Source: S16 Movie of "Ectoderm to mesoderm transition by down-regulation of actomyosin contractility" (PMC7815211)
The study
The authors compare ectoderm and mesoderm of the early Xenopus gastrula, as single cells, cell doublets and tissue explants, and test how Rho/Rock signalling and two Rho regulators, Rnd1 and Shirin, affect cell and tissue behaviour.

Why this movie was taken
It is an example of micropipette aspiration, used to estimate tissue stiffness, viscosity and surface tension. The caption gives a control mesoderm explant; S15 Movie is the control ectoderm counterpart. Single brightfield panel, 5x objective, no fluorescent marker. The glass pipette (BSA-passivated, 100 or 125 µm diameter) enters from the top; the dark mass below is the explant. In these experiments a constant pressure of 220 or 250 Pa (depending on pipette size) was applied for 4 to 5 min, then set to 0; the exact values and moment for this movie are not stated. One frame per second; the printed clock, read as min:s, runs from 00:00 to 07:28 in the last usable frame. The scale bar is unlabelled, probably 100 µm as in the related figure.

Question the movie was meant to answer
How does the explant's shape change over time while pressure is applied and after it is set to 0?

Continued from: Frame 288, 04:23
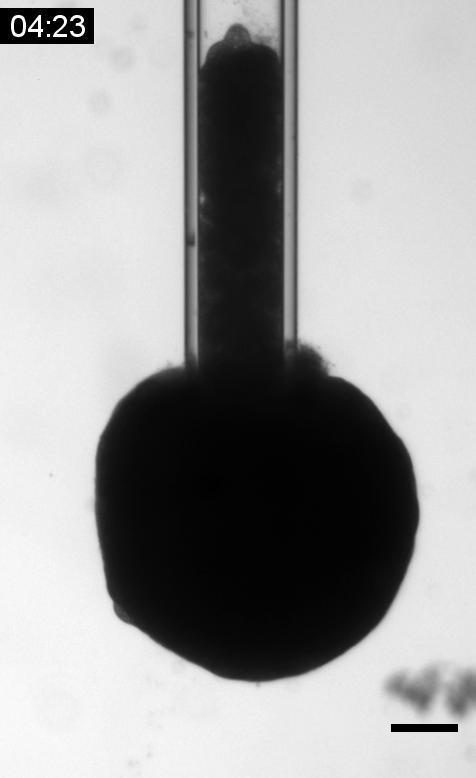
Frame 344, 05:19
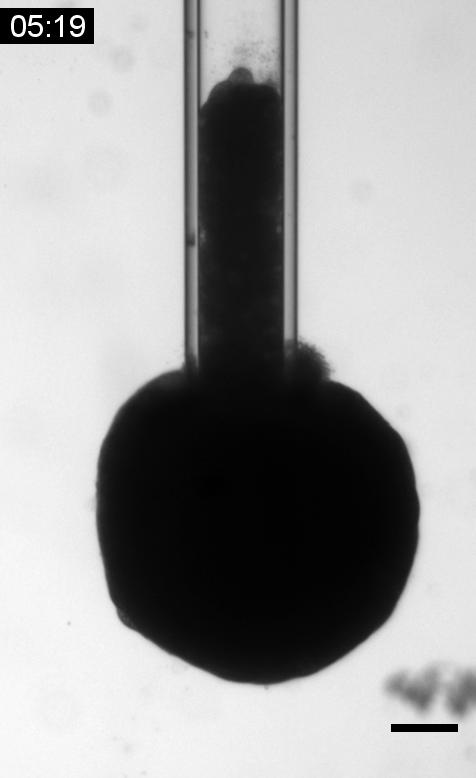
The mesoderm keeps backing out of the pipette, but its recoil dies away into slow retraction. The tongue shortens by about 60 to 65 µm in 56 s, at nearly 3 µm per second at first, about 1 by 04:51 and roughly 0.4 by the end. The quick part is probably release of stored elastic strain. The slow part fits surface tension pulling tissue back against viscous resistance, although a long elastic tail or wall friction could contribute.

About 520 µm of tongue remains, so only around 13% of its peak length has been recovered. This weakens my reading of the first seconds as mostly elastic: much of that entry was irreversible, or its stress relaxed during suction as cells rearranged, unless friction is holding the column.

The base of the ball descends only about 5 µm, mainly early, so the explant itself is shortening. Wall gaps retreat about as far as the front, or slightly less, suggesting mostly plug-like sliding with some column shortening. The leading cells stay attached.

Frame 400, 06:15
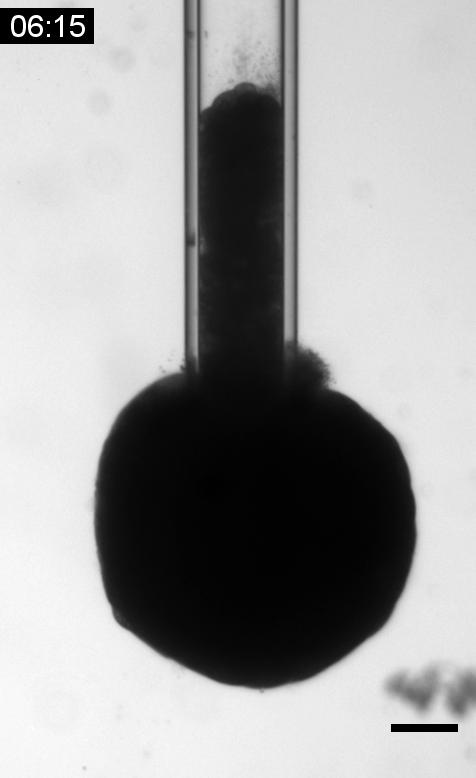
The mesoderm is still retracting slowly, without another fast recoil. Its tip backs out by about 23 µm in 56 s, easing from roughly 0.5 to 0.3 µm per second, and leaves about 500 µm of tongue. Roughly a sixth of the peak length has now been recovered. A slow, fairly steady retreat fits surface tension working against cell slippage, although a fading elastic tail or friction with the glass could also set this pace.

The tip overstates the tissue's retreat: the most prominent leading cell sinks toward its neighbours, while the rest of the front retreats only about half as far. Adhesion and cortical tension may be drawing that cell in, though it could also be rolling.

The base descends about 6 µm, so part of the retreat is movement of the whole explant. One shoulder drops about 14 µm, the other only about 6 µm, and the flanks shift sideways, so the ball also swivels. The granular clump beside the rim stays put as that shoulder falls away, so it is probably the debris of broken cells, or loose cells, stuck to the glass.

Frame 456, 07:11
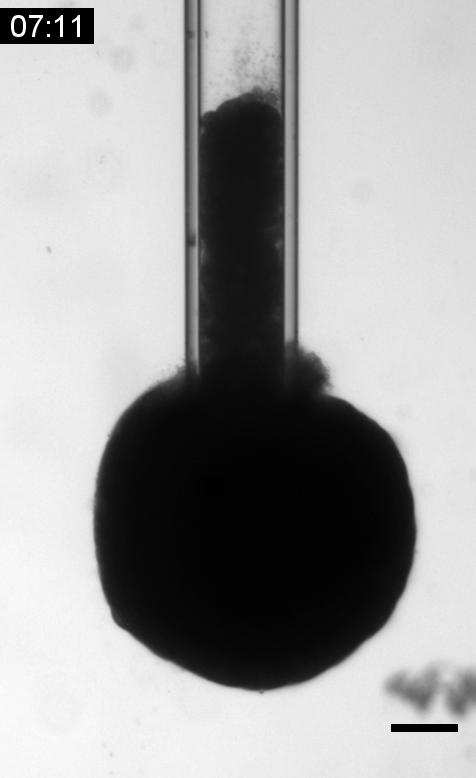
The mesoderm is still backing out of the pipette, but ever more slowly. Most of its front retreats about 13 µm in 56 s, roughly 0.2 µm per second, while the tip retreats somewhat less and leaves about 490 µm of tongue, so nearly a fifth of the peak length has been recovered. The persistent slow retreat fits surface tension drawing tissue back against viscous resistance, but the continued slowing leaves room for an elastic tail or wall friction. The large remnant still points to cells that rearranged during suction rather than merely stretched.

The base descends only 3 to 4 µm, so most of the retreat is shortening of the explant. The returning tissue is too little to enlarge the ball visibly. The shoulders slip down from the rim by about 9 and 5 µm, more than the base, so tissue around the mouth is probably relaxing locally. The granular clump stays on the glass, strengthening the reading that it is debris or loose cells.

The once prominent leading cell flattens into the front, perhaps through renewed contact, and on that side its edge merges with the granular patch, so I cannot tell whether it stays intact.

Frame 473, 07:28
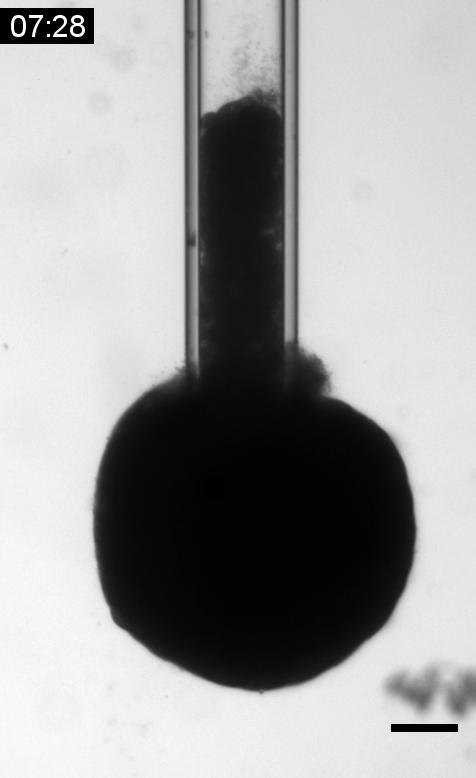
The mesoderm barely changes in these 17 s. Its front backs out by only about 3 µm, still near 0.2 µm per second, while the base and shoulders descend by about 1 to 2 µm, close to the limit of what can be measured. The slow retraction therefore probably continues, driven by weak surface tension against cell slippage, but too short a stretch is visible to say whether it is still slowing.

The recording ends about three minutes after the reversal with roughly 490 µm of tongue still in the pipette, so a little under a fifth of the peak length has been recovered and the explant has not returned to a ball. Under load this tissue deformed largely irreversibly on this timescale, probably because cells exchanged neighbours and relaxed the stored strain, although wall friction may hold some of the column. Retraction has not reached an end point. The tongue stays continuous, so adhesion has held the tissue together throughout loading and release, but fine granules still lie ahead of the front, so a few exposed cells may not have survived.

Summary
The explant is cohesive mesoderm: adhesion and actomyosin tension keep it rounded, while cell slippage probably lets it flow. Suction, given as 250 Pa on the movie's title card, seals it to the pipette at 00:05 and pulls in a tongue that decelerates within seconds. Measured from the mouth's position at 00:00, the tip reaches about 335 µm by 00:08 and 490 µm by 00:52. Slow, uneven creep, with a speed-up from about 01:10, then carries it to about 600 µm at 04:21, mostly as a plug. From 04:22 it reverses, presumably because pressure was set to 0. Retraction starts at about 7 µm per second and falls to 0.2 by the end, leaving about 490 µm at 07:28. Stored strain probably drives the early recoil, with surface tension contributing to the slow retreat. The ball narrows slightly and smooths, and the tissue remains continuous throughout, although granules appear at the front and beside the rim.

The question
The movie answers the shape question clearly. Under suction a near-sphere (00:00) becomes a ball with a long tongue: about four fifths of its peak length is present by 00:52, and the rest creeps in by 04:21. After that the tongue shortens quickly, then slowly, but by a little under a fifth, and the explant is not a sphere again at 07:28. Stiffness, viscosity and surface tension are answered only in part: the creep rate varies, the ball seats and swivels on the rim, and retraction has not ended. In S15 Movie, also labelled 250 Pa, the ectoderm tongue peaks at only about 280 µm, recovers nearly half of that by the end, and finishes as a smooth dome. This suggests that ectoderm resists and recovers more, and separate work found single ectoderm cells stiffer and ectoderm more resistant to dissociation [PMC5537356]. It is one explant each, and the ectoderm pipette is narrower (bore about 100 to 105 against 124 µm), so the sizes are not directly comparable.

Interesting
1. Incomplete recovery. The tip at 07:28 is back only to about its 00:52 position, so much of the early entry was not recovered. Cells may have rearranged or relaxed their junctions during suction, or the glass may hold the column. The incomplete recovery is certain, its cause is not; the ectoderm's larger recovery makes friction alone less likely. Test: release after 10, 60 and 240 s, track labelled cells, and vary the glass coating.

2. Possible cell damage. Fine granules gather ahead of the front from about 01:25, and the rounded cells heaped beside the rim turn into a granular clump by about 03:50. Cells may have lysed and shed yolk, so I cannot be sure every front cell survived. Debris also lies ahead of the ectoderm front, so this is not special to mesoderm. Confidence is moderate for the clump, low for the front. Test: a membrane-impermeant dye with a membrane marker.

3. Surface smoothing. The rounded shoulder cell of 00:52 and much of the flank bulge are lost from the outline later, perhaps drawn in by adhesion and tension. Confidence is low, since rotation or cell loss could hide them. Test: three-dimensional imaging of mosaic-labelled explants, with and without suction.

